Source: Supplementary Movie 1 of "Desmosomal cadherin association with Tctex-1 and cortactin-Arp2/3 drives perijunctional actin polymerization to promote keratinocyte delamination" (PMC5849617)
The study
The authors ask how desmoglein 1 (Dsg1), a desmosomal cadherin, and its binding partner Tctex-1, a dynein light chain, affect the actin cytoskeleton and mechanical tension at cell-cell junctions in primary normal human epidermal keratinocytes grown in culture.

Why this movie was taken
It belongs to a set of three laser-cutting recordings comparing cells expressing mCherry, full-length Dsg1 or a truncated Dsg1 (Dsg1-909). This one is the mCherry control. The undifferentiated cells also express E-cadherin tagged with YFP, which labels cell-cell borders; it is the only signal shown, in greyscale (brighter means more E-cadherin-YFP). Cells were kept in 1.2 mM calcium medium for 24 h before imaging. A two-photon laser was used to ablate a cell-cell junction; the cut site is not marked in the frames. Single panel. Images were taken at 1 frame per second, for 2 s before and 45 s after ablation. No clock or scale bar is printed.

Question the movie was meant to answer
How do the E-cadherin-labelled border and the cell vertices at its ends behave after the laser cut, and over what time?

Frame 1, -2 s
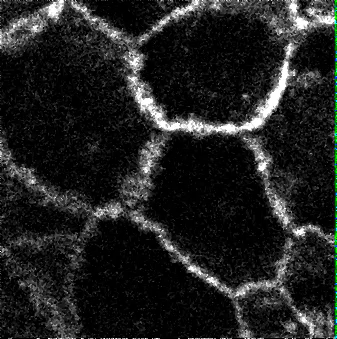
These undifferentiated human keratinocytes form a closed epithelial sheet, held together by E-cadherin molecules that bind their counterparts on the neighbouring cell. A day in 1.2 mM calcium has let these contacts mature, and E-cadherin-YFP now outlines nearly every cell as a continuous border, with three or more cells meeting at each vertex. In epithelia generally, catenins couple E-cadherin to cortical actin, and myosin II pulls on that actin, so each border carries tension that its neighbours balance at the vertices. Neither actin nor myosin is visible here. Cutting one border should upset this balance: the faster its end vertices spring apart, the more tension it held relative to the viscous drag around it. This mCherry cell sheet gives the baseline against which the Dsg1 constructs are judged.

Two seconds before the cut, the network is intact. E-cadherin is densest along the rounded lower edge of one cell, including the short, fairly straight border it shares with the cell below, whose two vertices are well defined. Other borders are fainter and broader, probably because those membranes slope through the optical section or the cells express less reporter. Brightness alone does not report tension; only the recoil can test that.

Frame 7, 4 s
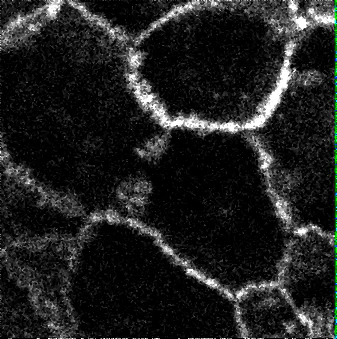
The laser has severed the left-hand border of the central keratinocyte, a fainter, broader contact than the short bright one I singled out earlier, and the network is starting to relax. E-cadherin is interrupted mid-border by 0 s, leaving two stumps. That gap alone could be partly bleaching, but by 4 s the end vertices have moved apart, the lower one further, lengthening the distance between them by about 11%. This indicates that the border was carrying tension.

The separation builds over several frames rather than in one jump: the vertices barely move in the first second, then part steadily, as expected when neighbouring contractile cortices pull against viscous drag. The stumps' facing ends separate little, so vertex displacement is the better readout. The cell below now has a smoother, arched top, probably because its cortex is no longer pulled up at that vertex.

The response already reaches beyond the cut border. The central cell's opposite, right-hand border is shifting outward too, and the cell's outline encloses about 6% more area than before the cut. Losing one side probably lets the whole cell relax against its neighbours.

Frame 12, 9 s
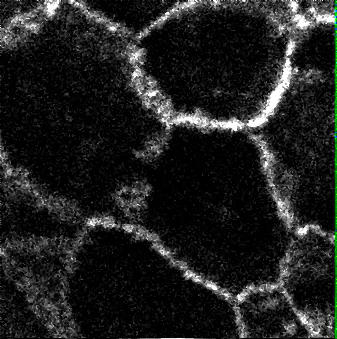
The cut border is still relaxing: both end vertices keep moving outward between 4 and 9 s, adding about another tenth to their separation, now about a fifth longer than before the cut. They move in small, same-direction steps, the lower vertex clearly further than the upper. The movement slows a little towards the end of this interval, as expected if a viscoelastic cortex is using up its tension imbalance, though five seconds is too short to define a plateau.

The cell below yields at that vertex, its arched top sinking and flattening, probably as tension along its other borders draws the released corner down. The rounded cell above lifts its lower edge, and its left border begins to broaden. The central cell's far-side vertices move outward as well, so its outline now encloses about 12% more area. The cell on the other side of the cut also pushes its outer borders away, so both cells that shared the severed contact are spreading.

The E-cadherin stumps lag behind the vertices, so the gap between them widens only slightly, perhaps because membrane or cytoskeleton still tethers them. E-cadherin does not refill the gap; in cultured mouse keratinocytes only around 40% of junctional E-cadherin is mobile (PMC3747223).

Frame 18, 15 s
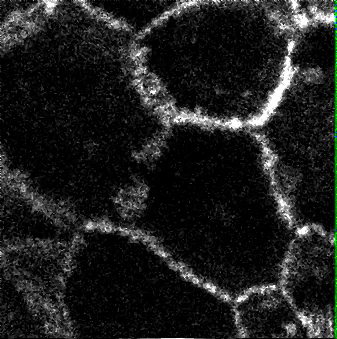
The tissue is still relaxing around the cut, but more slowly. Both end vertices keep creeping apart from 9 to 15 s, adding about 6 to 7% to their separation, roughly half the rate of the previous five seconds. This slowing fits a viscoelastic network approaching a new force balance, though no plateau has been reached.

The cell below continues to lower and flatten its top at the released vertex, and its left flank bulges slightly outward. The rounded cell above draws the left end of its lower border up more than the right, while the right end slides outward. The central cell's far-side vertices keep shifting outward too, and its area is now about 17% above the pre-cut value, so the relaxation is shared by the whole cell.

The rounded cell's left border changes character: it broadens by roughly a third and its E-cadherin splits into a mottled, double-stranded band around darker patches. Probably this contact tilts into the optical section or loosens into folds as the vertex moves, though a local focus change could look similar.

The facing ends of the E-cadherin stumps hardly move, so the remaining contact is being stretched as its vertices withdraw. Probably the laser disrupted the load-bearing cortex while membrane still spans the dark gap, perhaps with bleached E-cadherin; this label cannot settle that. The gap shows no clear refilling.

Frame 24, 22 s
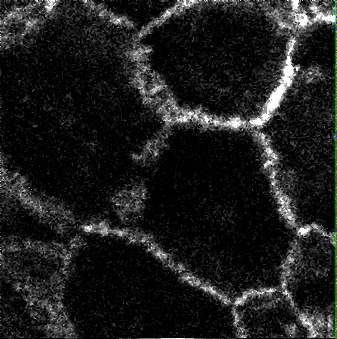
The network is relaxing ever more slowly: both end vertices still creep apart between 15 and 22 s, adding nearly 5% to their separation, with movement from one second to the next close to the noise but always in the same direction overall. The fast early phase and this slow tail together fit viscoelastic relaxation, in which the tension imbalance left by the cut drives ever slower flow of cortex and cytoplasm. No plateau has been reached.

The cell below flattens its top further near the released vertex, and the rounded cell above pulls the left end of its lower border slightly higher, so that border now tilts. The right end of that border and the central cell's other far-side vertices also keep drifting outward, by less than before, and the cell's area is now a little over a fifth above its pre-cut value. The rounded cell's left border broadens a little more and stays double-stranded.

E-cadherin does not refill the gap, and the stumps' facing ends stay almost in place. The upper stump is growing longer, thinner and dimmer as its vertex withdraws. The sheet shows no sign of repair pulling the vertices back together.

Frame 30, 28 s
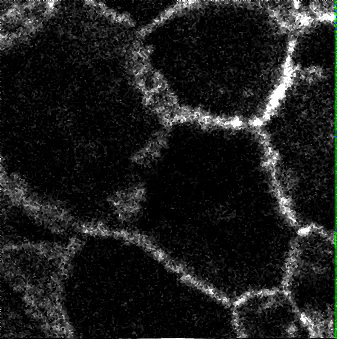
The sheet has passed from recoil into slow creep. From 22 to 28 s the two end vertices separate by only about another 2 to 3%, little more than the jitter between neighbouring frames but a consistent outward trend across the interval. The neighbouring borders, together with the cells' own elasticity and attachment to the substrate, probably balance most of the pull that the cut border used to resist, but not yet all of it.

The surrounding cells keep the shapes they took during the recoil, with small further changes: the cell below lowers its flattened top and moves its left corner slightly outward, and the rounded cell keeps its tilted lower border. The central cell's area edges up to about 24% above its pre-cut value.

Both E-cadherin stumps persist with the gap between them unfilled, so reassembly of the contact is not detectable within half a minute. The upper stump is fainter and more diffuse, continuing a decline that began after the cut and is steeper than the general dimming of the field. Stretching of the stump as its vertex pulls away, tilt out of focus or real E-cadherin loss could each contribute.

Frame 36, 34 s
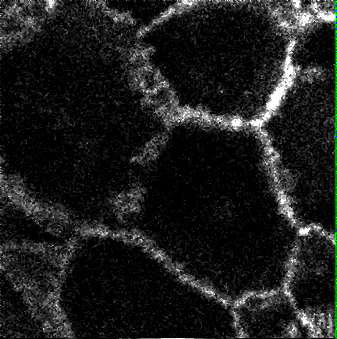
The sheet is still creeping, very slowly. Between 28 and 34 s the end vertices of the cut border separate by about another 2%, a drift too small to see from one frame to the next but clear across the interval. The rate is close to that of the last few seconds, so relaxation is no longer slowing much. The released tension now appears to be carried mostly by the intact borders and probably by substrate adhesions, which yield gradually.

The rounded cell's lower border keeps its tilt, and two dense E-cadherin clusters near its far end keep their spacing, so that stretch of contact is not measurably lengthening or shortening. The cell below continues to shift its left corner slightly outward and down, and the central cell widens a little further.

Both E-cadherin stumps remain, and the upper one holds roughly its reduced signal over these seconds. The darkest part of the gap has brightened only to about the level of the neighbouring cytoplasm, which is not a rebuilt contact. Any contractile repair, which in other epithelia often develops over minutes, is not detectable here yet.

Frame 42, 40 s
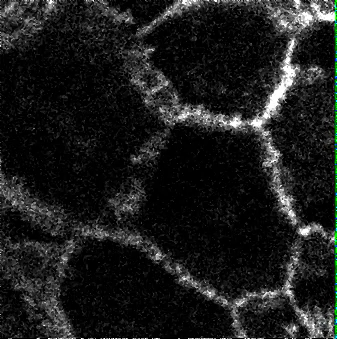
The slow creep continues: the end vertices of the cut border part by roughly another 2% between 34 and 40 s, at about the same rate as in the preceding seconds. The rounded cell's lower border keeps its tilt, and the cell below keeps its flattened top while its left corner drifts slightly further outward. The central cell's area is now nearly 30% above its pre-cut value.

A recoil that slows sharply and then gives way to a steady, much slower drift suggests two kinds of resistance. Elastic elements, probably neighbouring cortices and substrate adhesions, take up most of the load early, while some part of the network keeps flowing under the pull that remains. Continued spreading of the central cell itself could contribute as well.

Both E-cadherin stumps persist. Faint signal lies between them, but it is no brighter than the adjacent cytoplasm and under a tenth of the border's signal before the cut, too little to call E-cadherin recovery. The vertices are not drawing back together, so contractile repair is still not detectable.

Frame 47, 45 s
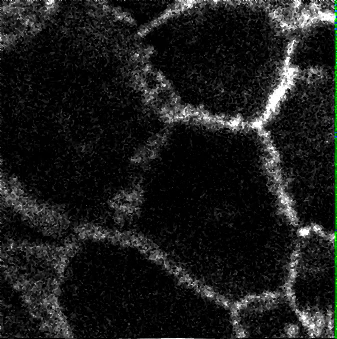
The sheet ends the recording still creeping: between 40 and 45 s the end vertices of the cut border part by about another 1 to 2%, with no sign that the drift has stopped. The rounded cell's tilted lower border and the flattened top of the cell below persist.

The faint signal between the stumps remains near cytoplasmic level and does not form a continuous border. With the gap unfilled and the vertices still apart, this contact shows neither clear E-cadherin recovery nor contractile repair within 45 s.

Over the whole movie, the control border lengthened between its vertices by about 40%. About half of that came in the first 9 s and four-fifths by 22 s, followed by slow creep that lasted to the end, as expected of a viscoelastic network that also flows. The central cell's outline grew by about 30% over the same time, so the cut relaxed the cell as a whole and not only one border. One cut shows that this border was under tension, but not how much: initial recoil speed is comparable with the Dsg1 cells only if viscous drag is similar.

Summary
In keratinocyte sheets, E-cadherin joins neighbouring cells, and contractile cortices, unseen here, are thought to put their borders under tension. At -2 s the E-cadherin network was closed and its vertices stable. By 0 s the laser had interrupted the central cell's left border, and after about a second its end vertices began to recoil apart. Their separation grew by about 40% over the movie: half of this by 9 s, two-thirds by 15 s and four-fifths by 22 s. The lower vertex moved about twice as far as the upper. The cell below flattened its top, while the rounded cell above tilted its lower border.

The response was not confined to the cut border. From the first seconds the central cell's uncut-side vertices also shifted outward, and its outline came to enclose about 30% more area. The neighbour across the cut also pushed its outer borders away. From about 24 s the vertices no longer recoiled but crept apart slowly, at about a third of a percent of the original length per second, up to 45 s. The cut contact did not visibly recover.

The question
The cut border lost E-cadherin signal at its middle, leaving two stumps, while its end vertices moved apart quickly up to about 9 s, more slowly to about 22 s, then in a slow creep. Comparing -2, 9 and 22 s shows the recoil; 22, 34 and 45 s show the creep, clearest at the lower cell's corner. The vertices never returned. This movie answers the question clearly for direction and time course, but not for the endpoint, because no plateau was reached. The recoil shows that this border carried tension, but one control cut cannot give its absolute size. In the companion recordings the vertices part by about a tenth with full-length Dsg1 and by about a third with Dsg1-909; one cell each cannot establish a difference.

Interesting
First, the central cell spreads on its uncut side too. The displacements point away from the cut in several directions, and the rounded cell's upper right corner moves least, arguing against simple drift. The cut may lower tension around the whole cell, or the cell may flatten or swell after membrane damage. I am sure of the movement, not the cause; tracking all vertices in 3D with a myosin reporter would help.

Second, the rounded cell's left border starts to broaden by 9 s and is mottled and double-stranded by 15 s. It loses about half its E-cadherin signal by the end, while the central cell's opposite border does not dim. Its membranes may slacken, fold or tilt as tension falls, though local focus change is possible. I am sure of the change, not the cause; fast z-stacks with a membrane marker would distinguish these.

Third, the facing stump ends barely separate while the vertices withdraw, and the upper stump becomes longer, thinner and dimmer. Membrane or substrate adhesions may hold the ends, with bleached E-cadherin bridging the gap. I am confident of the mismatch only; a membrane dye, an actin label and sub-ablation bleaching controls could test it.

